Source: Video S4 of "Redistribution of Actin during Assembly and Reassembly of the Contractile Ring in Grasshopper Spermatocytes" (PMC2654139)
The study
The authors use flattened primary cultures of living spermatocytes from the grasshopper Melanopus femurrubrum (spelling as in the paper). They label actin filaments and microtubules, and in some experiments move the spindle with a microneedle, to study where the actin of the contractile ring comes from.

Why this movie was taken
It belongs to a set that follows labelled actin filaments in live cells during cytokinesis. Actin filaments were labelled by microinjecting Alexa 488-phalloidin, which binds filamentous actin. No spindle manipulation is described for this cell. This is a single-panel, greyscale view focused on the midplane of the cell during the furrow ingression stage; a companion movie views the cell surface at an earlier stage. The spindle is unlabelled, but mitochondria flanking it autofluoresce in the same channel, so not all signal is actin. An arrow added by the authors marks one actin filament or cable in part of the movie. Frames are 10 s apart (51 frames, about 8 min if all are shown); no clock or scale bar is visible in the first and last frames.

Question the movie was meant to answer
How do labelled actin filaments behave near the contractile ring while the cell divides, and does their position or direction change?

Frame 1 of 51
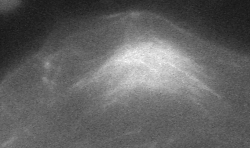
A spermatocyte is dividing in two, and the force for that comes from a contractile ring of actin filaments and myosin II under the membrane at the equator. Signals from the spindle, especially its midzone microtubules, normally tell the cortex where to build the ring; myosin then slides the filaments and the furrow moves inward. What is less settled is where the ring's actin comes from. There is evidence both for flow of existing filaments from the poles and for new assembly at the furrow (PMC5691081), and human cells show very little flow (PMC5673306). Phalloidin tags filaments so they can be followed, though it also stabilises them and may slow their turnover.

The equatorial margin still bulges outward, so ingression has not visibly begun, and its thin cortex is only faintly labelled. The brightest structure is a bowed mass lying well beneath that margin, with arms that splay away on both flanks toward the presumed poles. Its place and chevron shape fit the autofluorescent mitochondria that flank the unlabelled spindle, so it is not good evidence that ring actin has accumulated, although actin may overlap it. Some of the thin streaks along its flanks could be actin cables. One frame cannot show whether any of them are moving or turning; that is what to watch.

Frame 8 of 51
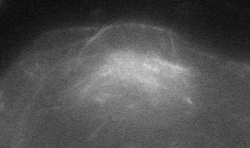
The equatorial bulge is flattening, though only modestly so far. Over about 70 s its outward peak has become a blunt dome, and its height above the margin on either side has fallen by roughly a fifth. Most of the peak's inward movement is not furrowing: the right margin sank about as far, while the left margin moved outward, so the cell is also tilting or changing shape. The remainder could be early contraction driven by myosin at the equator, but there is no concave furrow. The mass beneath, probably mitochondria beside the spindle, sank in step with the margin and kept its distance from it.

Thin actin cables now link both shoulders of the dome to the cytoplasm. They appeared within the first 10 s, too abruptly to be read as assembly rather than a change of focus. The left one shortened over the next minute; the right one persisted as a faint strut, perhaps carrying tension. Along the mass, a streak on the right edge sharpened while a longer, deeper one was reduced to a short stub. These could be actin cables or mitochondrial strands, so neither shows filaments sliding toward the equator. The cell dims overall, as expected from bleaching, so the loss of brightness does not prove loss of actin.

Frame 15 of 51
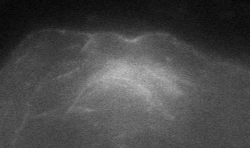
The cell has now formed a true cleavage furrow. The equatorial cortex lost most of its dome over about 30 s, then buckled inward within the next 10 s into a notch that is narrow and rich in filamentous actin at its base. The shoulders stayed high while the notch deepened, so contraction is concentrated in a small patch of cortex, as expected if myosin II is shortening a ring there. The actin at the notch could have been gathered by contraction, newly assembled, or both.

The mass beneath, probably mitochondria flanking the spindle, has resolved into bowed strands whose arms splay deeper on either side. It keeps sinking with the margin at a nearly constant distance, so cortex and spindle region are moving inward together. On the left flank a long, straight streak has formed along its edge; it could be an actin cable or a mitochondrial strand, and its inner end lies farther from the furrow, so it is not evidence of gathering toward the ring. Clearer actin cables lie in the shoulders. The left shoulder's cable shortened to a stub and the right shoulder's strut vanished; both could reflect disassembly, incorporation into the cortex or loss of focus.

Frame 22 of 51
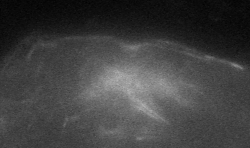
The furrow advances slowly, and the contraction now draws in a wider stretch of cortex. The notch, still rich in filamentous actin, sharpened for about 40 s and then became shallower and blurred as its right shoulder sank. Its base nonetheless ended up deeper, so this is not regression; tension spreading to the shoulders, or the cleft tilting out of focus, could explain the change. The mass beneath sank with it and kept its distance.

A short actin rod under the right shoulder moved toward the equator for about 40 s while the notch barely moved sideways, closing about a fifth of the distance before it faded. This is a small step, but in the direction expected of cortical flow.

The mass beside the spindle has become asymmetric: on the right, a bowed strand straightened and condensed into a bright, tapered bundle whose tip barely moved. It could be mitochondria drawn together along spindle microtubules, or actin beside them, so it does not show ring actin under tension. On the left, the long straight streak shrank to a stub over roughly 30 s, by shortening or loss of focus.

Farther along the right margin, a cortical actin streak appeared and lengthened toward the furrow. That could be transport or local assembly; its brightest part has not clearly travelled equatorward.

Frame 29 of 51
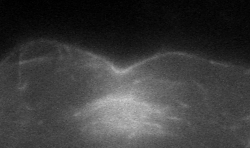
The furrow is now a clear cleft, and its ring is constricting faster: filamentous actin forms a sharp crescent lining the base, which moved inward about three times as far as in the previous 70 s. In the last 20 s the base still advanced while both shoulder crests held their height, so this is local cortical contraction, probably driven by myosin II, rather than whole-cell drift.

The interior pattern changed abruptly about 30 s before this frame, within a single 10 s step, almost certainly because the focal plane moved nearer the midplane. Some of the furrow's apparent advance and brightening belongs to that step. The loss of the oblique bundle, the margin streak and the long cables in the left half therefore cannot be read as disassembly or incorporation. The deep mass now appears lens-shaped, with strands bowed along the presumed pole-to-pole axis, clearly separate from the actin-lined cortex, as expected of mitochondria flanking the spindle.

Within the new view, actin beside the left furrow wall persists, and thin cables cross beneath the left shoulder. They show no clear equatorward transport over 20 s. Short oblique cables lie to the right of the base.

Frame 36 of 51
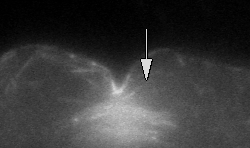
The contractile ring is drawing the equator inward steadily, and the cleft has changed from a shallow V to a narrow, steep-walled one. The base advanced while the right shoulder stayed rounded and high. Filamentous actin at the base brightened by about a third and spread up both walls while the cytoplasm's signal hardly changed. That is consistent with cortex being compacted by contraction, though assembly or edge-on overlap of the walls would also raise the signal. The right wall kinked in one frame before it steepened, perhaps cortical buckling under uneven tension. The furrow has closed nearly half of its gap to the mitochondria beside the spindle, which it had previously been following at a constant distance.

Short oblique cables to the right of the base now lie almost against the ring. They sank with it, about two-thirds as far as the base, and shifted only slightly toward the equator, so the ring both carried them inward and caught up with them. The authors' arrow closes about two-fifths of its sideways distance to the furrow in 30 s, suggesting equatorward cable transport, although its target is too faint to confirm independently. On the left, subcortical cables have appeared nearer the furrow; transport, assembly or focus could explain that.

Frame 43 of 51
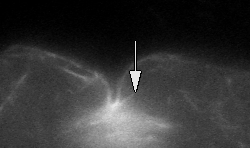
The contractile ring has driven the furrow almost onto the mitochondria beside the spindle: its base advanced steadily over about 70 s while their mass barely moved. The furrow walls have become nearly parallel, and the rounded actin-rich base has turned into two bright walls meeting at a point.

On the right, an oblique cable now runs from the ring into the cytoplasm. It became distinct after about 30 s, with its inner end merging with the base, and has stayed attached as the ring descends. The authors' arrow at its outer end moves inward with the ring but closes only about a quarter of its sideways distance, much more slowly than before. Since the cable became visible, its outer end has sunk about twice as far as the base with little sideways approach, so its free part looks shorter. It may be drawn into the ring or may be depolymerising; the faint signal cannot separate these.

Under the left shoulder, a cable brightened and tilted toward the furrow as the cortex sloped more steeply. Its far end then drew in while its near end stayed put, which looks like shortening more than sliding, though focus could contribute.

Farther out, filaments have begun to move. A bright actin spot in the right half started toward the equator in the last 20 s, whereas a long cable in the far left half has been shifting poleward for about 40 s.

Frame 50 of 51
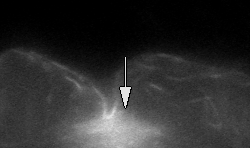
Actin in the right half moves clearly toward the equator while the ring keeps constricting. A cable under the right shoulder travelled for about 60 s and closed more than a third of its distance to the furrow. The bright spot farther out moved the same way for about 20 s and then merged into other filaments. The margin above them stayed in place and the furrow shifted far less, so this is not whole-cell drift and fits cortical flow. In the left half, however, the long cable moved poleward and left the view within about 20 s. Both halves thus moved in the same overall direction, so one cell surface sliding past the midplane is an alternative to flow converging on the ring.

The marked cable changes direction more than position. It stayed oblique and joined to the ring for about 30 s, then swung flatter, toward the presumed pole-to-pole axis, as its outer end sank faster than the base. It came no closer sideways until the last 10 s, when it was almost too faint to see, through disassembly, incorporation or focus.

The furrow now meets the mitochondria beside the spindle, which sank about half as far as its base, so it may be pushing them. The base advanced slowly, then jumped about 10 s before this frame as the walls spread and the cell dimmed by about a tenth; refocusing probably exaggerates that step. Under the left shoulder, a cable shrank to a streak after the same step, so loss of focus is as likely as disassembly.

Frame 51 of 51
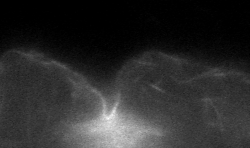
The ring keeps its grip on the furrow, but ingression over these last 10 s is slight: the base moves only a little deeper into the mitochondrial mass. The two walls, both lined by filamentous actin, meet in a sharper V. The right wall looks more complete mainly because the authors' marker no longer covers it; its actin signal has not risen.

The left subcortical cable has faded to haze; one frame cannot separate disassembly from loss of focus. The cable under the right shoulder keeps its inner end in place and looks slightly longer, so its run toward the equator has paused. The marked cable is no longer distinguishable, leaving its fate open.

The movie ends before the cell separates. It shows cables near the ring changing position and angle, and some in the right half moving toward the equator for up to a minute, which is compatible with cortical flow supplying ring actin. It does not show a cable entering the ring from far away, and it does not exclude local assembly.

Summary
The spermatocyte divides by tightening an actin-lined equatorial cortex, presumably powered by myosin II, which is not labelled here. At 0 s the equator still bulged outward. The bulge flattened modestly by 70 s, partly hidden by a tilt of the whole margin, and buckled into a narrow, actin-rich notch at about 110 s. The notch broadened as its right shoulder sank by 210 s. Ingression then became about three times faster, giving a clear cleft with an actin crescent at its base by 280 s. From 350 to 420 s the cleft grew narrow and steep-walled as actin at its base brightened. By 490–500 s its base reached the mass beneath it, and the movie ended before separation.

That bright, bowed mass with splayed arms is probably mainly mitochondria flanking the spindle, as in the companion cells, so its changing strands are weak evidence about actin. Finer cables in the shoulders appeared, tilted, moved, shortened or faded as the furrow advanced. Abrupt focus changes, at about 250 s and probably again at about 480 s, prevent following most of them throughout.

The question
Partly answered: cables near the ring change both position and direction. The clearest transport is in the right half. A cable under the right shoulder moved toward the equator from about 430 to 490 s (frames 44–50), closing more than a third of its distance to the furrow while the margin stayed in place, then paused. A bright actin spot farther out moved the same way from about 400 to 440 s, and a short rod took a small equatorward step at 150–190 s. The authors' arrow approached the furrow fastest at 320–350 s, when its target is barely visible. Once distinct, the marked cable was joined to the ring, shortened, and swung toward the presumed pole-to-pole axis with little further sideways approach; by frame 51 it was indistinguishable. In the far left half, a long cable moved poleward from about 390 to 440 s, in the same overall direction as the right-half filaments, so a surface sliding past the midplane could contribute. Cortical flow toward the ring is therefore supported on one side, but steady delivery from afar is not shown, and local assembly remains possible.

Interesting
1. The mitochondrial mass sinks in step with the equatorial cortex, keeping a nearly constant distance from it for the first 240 s (frames 1–25); the furrow closes the gap only later. Cytoplasmic pressure or cortex–spindle links could couple them, but drift or cell rounding could mimic this. The constant gap is clear, its cause uncertain; track mitochondria, spindle and substrate markers in three dimensions, and cut candidate links.

2. Straight cables join the cortex to deeper cytoplasm in the shoulders, away from the ring (frames 5 and 29). They may carry tension or brace the cortex. Moderate confidence that they are actin, low for function; laser-cut single cables and measure recoil, and use a second actin probe to check for phalloidin stabilisation.

3. The cleft becomes asymmetric: the right wall stays steep below a rounded shoulder, while the left shoulder slopes gradually (frames 43 and 51). Cortical tension or adhesion may differ between the future daughters. The shape is clear, the cause uncertain; compare many cells, image myosin II and measure tension on each side, with z-stacks to exclude a tilted cleft.

